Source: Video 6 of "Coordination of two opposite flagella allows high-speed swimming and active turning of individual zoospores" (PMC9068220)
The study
The authors film zoospores of the plant pathogen Phytophthora parasitica swimming in water, and combine tracking, high-speed imaging and modelling to study what the two flagella do. The cell body is about 9 by 5 µm. One flagellum is anterior and carries lateral hairs (mastigonemes); the other is posterior, longer and smooth. They point in opposite directions along the body axis.

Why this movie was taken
It shows one zoospore around a change of swimming direction. The anterior flagellum is sometimes hidden under the cell body, so for these recordings the focal plane was set slightly away from that of the body to make its shape visible. Untreated cell, no label, single panel: transmitted brightfield, 40× objective, in an uncovered water film about 100 µm thick. Turning videos were recorded at 2000 frames per second; the printed clock runs from 0.0 to 402.0 ms, and about half of the file's frames seem to be repeats. Scale bar 10 µm.

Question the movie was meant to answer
What do the shape and beating of the flagella, especially the anterior one, look like while the zoospore changes direction, and how does the cell body move?

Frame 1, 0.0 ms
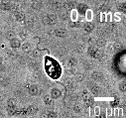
The zoospore is a wall-less, swimming spore that carries *Phytophthora* through water toward a host plant, driven by two flagella with different structures. In zoospores of this kind, dynein motors slide the axoneme's microtubules to send bending waves from base to tip. On a smooth flagellum such waves push fluid toward the tip, so the posterior flagellum should push the cell from behind. On the anterior one, the stiff mastigonemes reverse the thrust, so the same kind of wave pulls the cell forward. The movie asks how this puller and pusher share the work when the cell changes course, and whether the anterior flagellum changes its beat.

At this moment the cell looks set up for ordinary swimming. The anterior flagellum leaves the tapered end and extends ahead in a chain of alternating bends, as expected of a travelling wave, though one frame cannot show the beat or its direction. The posterior flagellum trails from the rounded end as a fainter, more gently curved thread, so the two still oppose each other roughly along the body axis. The mastigonemes are too fine to resolve here. The mottled body interior probably reflects vesicles and vacuoles, but the deliberate defocus prevents identifying them.

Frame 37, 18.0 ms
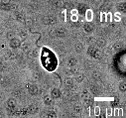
The zoospore is still swimming straight, with both flagella beating and the turn not yet begun. The body advances about 4.5 µm in 18 ms, roughly 250 µm/s, with its tapered end leading and its heading almost unchanged.

The anterior flagellum now shows the beat that one frame could not: bends form near its base and move outward toward the tip, and similar shapes return after about 12 ms, or roughly 80 beats per second. A smooth flagellum beating this way at the front would push the cell backward, so the forward progress fits thrust reversal by mastigonemes, though it doesn't prove it, because the posterior flagellum also pushes. The base of that posterior flagellum swings between two positions about twice as often, suggesting a faster, independently timed beat. Opposed along the body axis, the two thrusts probably add up with little net turning torque, which would keep the heading steady.

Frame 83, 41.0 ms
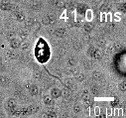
The zoospore keeps swimming at nearly its earlier speed, about 5.5 µm in 23 ms or roughly 240 µm/s, but its body is now rotating off its course. The long axis swings by about 15–20° while the cell keeps travelling obliquely, so body axis and path no longer match. This may be the wobble of ordinary helical swimming or the first step of a turn; the path itself has not yet followed the rotation.

The posterior flagellum extends into a straighter thread with shallow bends, lying along the path and oblique to the body. Its push on the rear would then be off-axis and would rotate the body in the direction seen, so it probably contributes to the torque. The anterior flagellum keeps beating, with shapes recurring after 11–12 ms, supporting the earlier estimate of 80 per second. It fades by 41 ms but remains bent, more likely tilting out of focus than stopping.

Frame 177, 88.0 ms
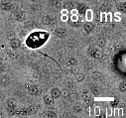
The zoospore has begun a sharp turn in two phases. Until about 72 ms it keeps swimming, slowed to roughly 170–180 µm/s, while its axis swings only about 10° and its path slowly bends to follow. Then forward progress nearly stops, below about 50 µm/s, and the body pivots almost on the spot by 55–60° in 16 ms. At this scale viscosity allows no coasting, so the cell must have lost most of its net in-plane thrust while gaining turning torque.

The posterior flagellum carries bends through about 76 ms, but by 80–88 ms it is smooth and gently arced, suggesting that its beat has weakened or paused. It keeps its direction as the body rotates, leaving it sharply angled to the body. Because the fast pivot begins as this flagellum smooths, the earlier idea that its off-axis push supplies the torque looks weaker. The anterior flagellum still forms hooks ahead of the tapered end near 50 and 61 ms, close to its earlier rhythm, then fades to faint traces by 78 ms. It probably does the turning, but its stroke cannot be seen during the pivot itself.

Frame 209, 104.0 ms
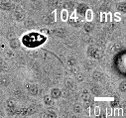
The zoospore has not yet resumed forward swimming, and it completes more of its reorientation in two steps that match the movement of its anterior flagellum. Over the first 10 ms the body slips about 1.5 µm rounded end first, roughly 150–170 µm/s, with little rotation. By 104 ms this drift has nearly stopped, and the tapered end has swung a further 15–20° toward the posterior flagellum.

The anterior flagellum comes back into view at about 91 ms as a short arc around the tapered end, on the side facing the posterior flagellum. It lies ahead of the cell by 98–100 ms and has swept to the opposite side by 102–104 ms. The slip occurs as it moves out in front, as expected if a forward reach pushes the body back, and the rotation resumes as it sweeps sideways. It therefore probably steers with large strokes that have a recovery and a power phase, although the parts outside the focal plane are not seen.

The posterior flagellum stays a smooth, shallow arc with only slight flexing and no clear travelling bends, which strengthens the case that its beat is paused or greatly weakened. It therefore probably adds drag more than drive.

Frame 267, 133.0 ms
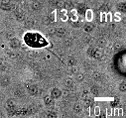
The zoospore is still turning nearly on the spot, but more slowly and unevenly, and its anterior flagellum looks like the driver. The tapered end swings a further 20–25° in 29 ms toward the posterior flagellum, mostly at 104–109 and 118–128 ms. It stalls or slightly recoils in between, while the body shifts only about 1 µm.

The anterior flagellum lies beside the tapered end, on the side away from the posterior flagellum, then reaches ahead as a hook by 118 ms and returns to that side by 124–128 ms. As it sweeps to that side, the tapered end moves the opposite way, as viscous drag on a side stroke should make it. The forward reach coincides with the stall, so this is probably a power-and-recovery stroke, somewhat like a breaststroke, replacing the swimming wave. This sweep follows the previous one by about 20 ms, or roughly 50 strokes per second, clearly slower than the 80 or so of the swimming beat. Parts of the flagellum leave focus, so its full shape remains uncertain.

The posterior flagellum remains a smooth arc with no clear travelling bends, supporting a continued pause. It still points toward the cell's new front, so steady forward swimming would probably require it to realign.

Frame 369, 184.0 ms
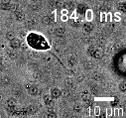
The zoospore is close to finishing its reorientation and now moves in small back-and-forth steps, turning only about 10–15° more in 51 ms, far slower than the initial pivot. The body nets about 1.5 µm, or 30 µm/s, tapered end first. It advances and swings toward the posterior flagellum around 145–150 ms, partly recoils by 158 ms, then advances and swings again by 167 ms.

The anterior flagellum arcs forward around the tapered end near 137, 156 and 175 ms, each time as the body stalls or recoils, and its bent part shifts to the side between these times as the body advances. The cycle lasts about 19–20 ms, so the slow stroke of about 50 per second continues and supports the power-and-recovery reading. Each bend arises at the base but stalls about 5–6 µm ahead of the cell instead of running on toward the tip. Because viscous flow erases inertia, only the difference between strokes remains as net motion.

The posterior flagellum still shows no clear travelling bends and still points ahead, so it has not resumed pushing from behind.

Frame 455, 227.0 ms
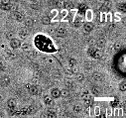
The zoospore has largely stopped turning and is now creeping tapered end first along its new heading, apparently pulled mainly by the anterior flagellum. The body advances about 4 µm in 43 ms, or 90 µm/s. It speeds up from about 60 to more than 100 µm/s, still well below its earlier swimming speed, while its axis nets only about 5–8° of rotation.

The anterior flagellum has changed its stroke. New bends arise at its base at about 187, 200 and 213 ms, and each now keeps moving outward until it is about 8 µm ahead of the tapered end, instead of stalling nearby. The interval between them is about 13 ms, or 75 per second, so the beat has also sped up from the 50 or so of the turn. This is a base-to-tip wave like the one used before the turn, and on a flagellum with mastigonemes it should pull. The body's speed rises and falls with each bend, but it no longer moves backward.

The posterior flagellum flexes but shows no clear travelling wave. Its visible part stays almost in place as the body slides past it, so it is probably bending passively near its hidden base, an early step toward trailing again.

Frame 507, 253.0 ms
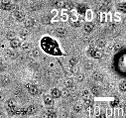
The zoospore is now swimming steadily along its new heading, still apparently pulled by the anterior flagellum alone. The body advances about 3.5 µm in 26 ms, or roughly 130 µm/s, with the tapered end leading. That is faster than the 90 µm/s average before, and no recoil is visible. The axis drifts only about 5° toward the posterior flagellum.

The anterior flagellum sends out successive travelling bends. Each appears as a short stub at the tapered end, at about 226, 238 and 250 ms, then extends as a curved thread about 6 µm ahead before it fades. The 12 ms interval, about 80 per second, brings the beat back to its pre-turn rate. Wave form and rate have therefore both returned near the base, although only this part of the flagellum is in focus, so the wave farther out cannot be compared.

The posterior flagellum stays nearly straight and still points ahead, so it probably adds drag while the body slides past it.

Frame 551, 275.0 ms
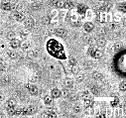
The zoospore keeps swimming steadily along its new heading, but it has not yet recovered its pre-turn speed. The body advances about 3 µm in 22 ms, or 130 µm/s, at an even pace with no visible recoil. This is about half its original speed; the missing push of the posterior flagellum is one possible reason, but a smaller anterior wave would do the same. The axis drifts another 5–7° toward the posterior flagellum, perhaps because that flagellum drags on one side of the cell.

The anterior flagellum continues its travelling wave, though it is fainter. A bend that left the base just before this interval moves outward until about 257 ms, and another leaves at about 263 ms, so the rhythm stays near 12–13 ms, or 80 per second.

The posterior flagellum changes from nearly straight to a smooth arc by 272–275 ms. A single bend could be passive, from drag as the body slides past, or an early sign of renewed beating. With no wave visible, passive bending seems more likely.

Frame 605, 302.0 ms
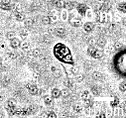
The zoospore swims somewhat faster along its new heading, apparently still pulled by its anterior flagellum. The body advances about 4.2 µm in 27 ms, averaging 150–160 µm/s, while its axis rotates by only a few degrees.

The anterior flagellum reaches ahead of the tapered end at about 280 ms. A shorter dark stub there at 288–293 ms is probably its base, but a particle lies just ahead of the cell, so these glimpses cannot give a beat rate.

The posterior flagellum still points ahead, its far part nearly fixed as the body slides past. It goes from a simple arc to a slight S by 302 ms. This could be the start of renewed beating, but no bend is seen travelling, so passive buckling remains possible.

A clear round compartment near the tapered end becomes more distinct, perhaps the water-expulsion vacuole. The whole cell interior brightens at the same time, while particles fixed in the field keep their look. The cell is therefore probably moving to a different depth, and this alone could reveal the compartment without any change in it.

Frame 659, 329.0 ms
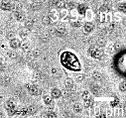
The zoospore is now swimming at nearly its pre-turn speed. Its body advances about 5 µm in 27 ms, or 190 µm/s, with no visible recoil, and its axis stays within a few degrees, so the new course is nearly settled.

The source of this thrust is hidden, because the anterior flagellum cannot be made out ahead of the tapered end. The posterior flagellum straightens from its slight S, and the piece still pointing ahead shortens to a faint length beside the rear half of the body. From about 327 ms a faint arc of filament emerges around the rounded end. It is probably the part of the same flagellum nearer its base, folded back as the body moves forward over it, so the apparent shortening ahead is at least partly a fold. No bends are seen travelling along it. Either the anterior flagellum supplies most of the thrust, or the posterior one is already helping unseen.

The clear compartment changes from round to wedge-shaped, but the cell's contrast is still changing as its depth changes, so this need not mean that the body has rolled.

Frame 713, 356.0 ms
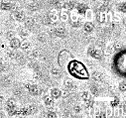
The zoospore is swimming at nearly its pre-turn speed, and its posterior flagellum is swinging from beside the body to behind it and begins to bend actively near the end of this interval. The body advances about 6 µm in 27 ms, or roughly 215 µm/s, with its axis turning by less than 10°.

The posterior flagellum first hugs the rounded end, then opens into a hairpin whose apex trails several micrometres behind it and stays nearly fixed in the water. Until about 349 ms this smooth shape fits a limp filament being drawn around its own bend. At 350–352 ms the limb leading to the cell suddenly flattens and the apex sharpens, and a smooth hairpin is back by 355–356 ms. The body moves less than 0.5 µm during the flattening, too little to reshape a limp filament, so dynein-driven bending has probably resumed, about 270 ms after the last visible waves.

One bending cycle in a folded flagellum should give little push, so the hidden anterior flagellum probably supplies most of the thrust. The cell interior brightens further inside a dark rim, as expected if its depth is still changing.

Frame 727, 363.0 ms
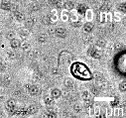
The posterior flagellum is beating rhythmically while still folded, so the zoospore's second motor is returning before it has fully realigned. At 357 ms it is a smooth hairpin behind the rounded end. By 358 ms its apex has sharpened and the limb nearest the cell has gained a reverse curve. That limb is flattened at 360 ms, then the free limb straightens at 362 ms, and a hairpin returns at 363 ms.

The body advances only about 1.5–2 µm, too little to pull a limp filament through so many shapes, which strengthens the case for dynein-driven bending. The changes pass from the near limb to the free limb, as a base-to-tip wave would. The flattened shape of 351 ms returns at 360 ms, so the cycle lasts about 9 ms, or roughly 110 beats per second, slower than the pre-turn beat.

The zoospore swims at roughly 250 µm/s, near its original speed, with little rotation. The folded flagellum's contribution is uncertain, and the anterior one remains hidden.

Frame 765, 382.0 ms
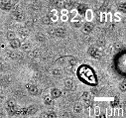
The zoospore's posterior flagellum is now clearly beating and unfolding behind the body, so both motors are probably in use. Its tight hairpin opens by 366 ms and its free end swings outward at 370 ms, then related but progressively more open shapes appear at 372, 376–379 and 382 ms. Bends shift outward from 363 to 366 ms and again from 372 to 376 ms, as dynein-driven waves travelling toward the tip would. The flattened shape of 360 ms returns at about 369 and 377 ms, so the cycle is 8–9 ms, or roughly 120 beats per second.

The body advances about 3.5–4 µm at roughly 190–200 µm/s, below the brief 250 µm/s, and its axis rotates about 10° toward the side where the free end lies, while the path lags behind. The flagellum is still oblique, so an off-axis push on the rear could cause this rotation, although helical wobble is an alternative. The anterior flagellum remains hidden, so its share of the thrust is unknown.

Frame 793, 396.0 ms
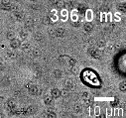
The posterior flagellum has settled into a regular travelling-wave beat, so the zoospore has largely restored its front-and-rear swimming arrangement. The unfolded flagellum cycles through an arch, a flatter wave and a shallow S at 382, 384 and 386 ms, and the S returns at about 393–394 ms, giving a period near 8 ms, or about 125 beats per second. This continues the rhythm it had while unfolding, still somewhat slower than its pre-turn beat. Its crest shifts toward the tip at 382–384 and 394–396 ms, as expected for dynein-driven waves that push a smooth flagellum's cell forward.

The body advances about 2.5 µm at roughly 180 µm/s, with only about 5–10° of rotation. Renewed posterior beating has therefore brought no clear gain in speed, perhaps because the flagellum still trails somewhat obliquely and spends part of its push sideways. The anterior flagellum, still hidden, probably remains an important puller, but its share cannot be measured here.

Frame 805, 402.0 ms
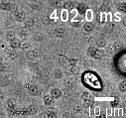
The zoospore ends the movie swimming forward again at close to its pre-turn speed, with its posterior flagellum beating behind it. The body advances about 1.3 µm in 6 ms, roughly 210 µm/s, but travels some 20–25° oblique to its long axis. The axis turns less than 5° in this time, so this may be the wobble of helical swimming seen before the turn.

The posterior flagellum passes from an arch to a shallow S at 396–397 ms and again at 401–402 ms, with the crest shifting toward the tip at 400–401 ms. The cycle has thus shortened from 8 ms to about 5–6 ms, or 170–200 beats per second, close to its pre-turn rhythm. It fades at 398–400 ms, however, and so few cycles cannot show whether this rate is stable.

Overall, posterior beating pauses while the anterior flagellum steers with slow, large strokes, and it resumes once the new course is set. The anterior flagellum remains hidden here, so its final waveform and share of thrust stay unknown.

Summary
The zoospore is driven by a front flagellum, whose mastigonemes should reverse wave thrust into a pull, and a smooth rear flagellum that pushes. Until about 41 ms both beat while the cell swims at roughly 240–250 µm/s, the anterior at 80–87 and the posterior at about 160 beats per second. The cell slows to about 175 µm/s by 72 ms. The posterior waves end near 76 ms, forward travel nearly stops, and the body pivots 55–60° in 16 ms. From about 91 to 185 ms the anterior flagellum makes large forward reaches and side sweeps at about 50 per second, while the tapered end swings in steps. By 190 ms the axis has turned about 145°, and about 160° by the end. From 187–200 ms outward-travelling anterior bends return at 75–80 per second, and the cell accelerates tapered end first to about 190–200 µm/s by 329 ms with no posterior wave visible. The posterior flagellum, left pointing ahead, is drawn into a hairpin behind the body, bends actively from about 351 ms, unfolds, and beats at 110–125 per second, then faster from about 393 ms.

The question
The movie answers much of it. Before the turn the anterior flagellum carries base-to-tip bends. It is hidden during the fast pivot (about 79–90 ms). It then arcs ahead as the body slips back or stalls, and sweeps to the side away from the posterior flagellum as the tapered end turns the other way, a power-and-recovery stroke with a cycle near 20 ms. Its bends stall 5–6 µm ahead of the cell until about 185 ms; after that they run outward every 12–13 ms, so the swimming wave returns, at least near the base. It is hidden again after about 300 ms. The posterior flagellum shows waves to 76 ms, a smooth form until about 350 ms, then beating. The body stops, pivots, slips backward (88–98 ms), rocks, then accelerates. Anterior steering is well supported from 91 ms, but inferred for the pivot itself. In *P. infestans*, turns are also linked to desynchronized flagella (PMC11554144).

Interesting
1. The posterior flagellum shows no waves for about 270 ms, then restarts while folded. This suggests a local switch, possibly calcium, which governs flagellar beating in sperm and *Chlamydomonas* and affects swimming patterns in zoospores (PMC11554144), rather than restart by realignment. Confidence is fairly high for the pause, low for the mechanism. Calcium imaging with flagellar tracking would test it.

2. The anterior flagellum changes gear: from 80–87 beats per second to about 50 large strokes per second while turning, then back to about 80 as travelling bends return and the cell accelerates. The cell reaches about 200 µm/s before posterior waves are visible, and their return brings no clear gain, so the anterior flagellum may supply most thrust. Confidence is high for the rate change, moderate for the thrust share. Removing one flagellum, or mapping flow around the cell, would measure each share.

3. The body is dark inside at 253 ms but bright with a dark rim at 356 and 402 ms, while fixed particles keep their look, so a focus drift is unlikely and the cell probably changed depth. The turn is then three-dimensional, and body roll cannot be read from the clear compartment. Confidence is moderate. Holographic or two-plane imaging would test it.

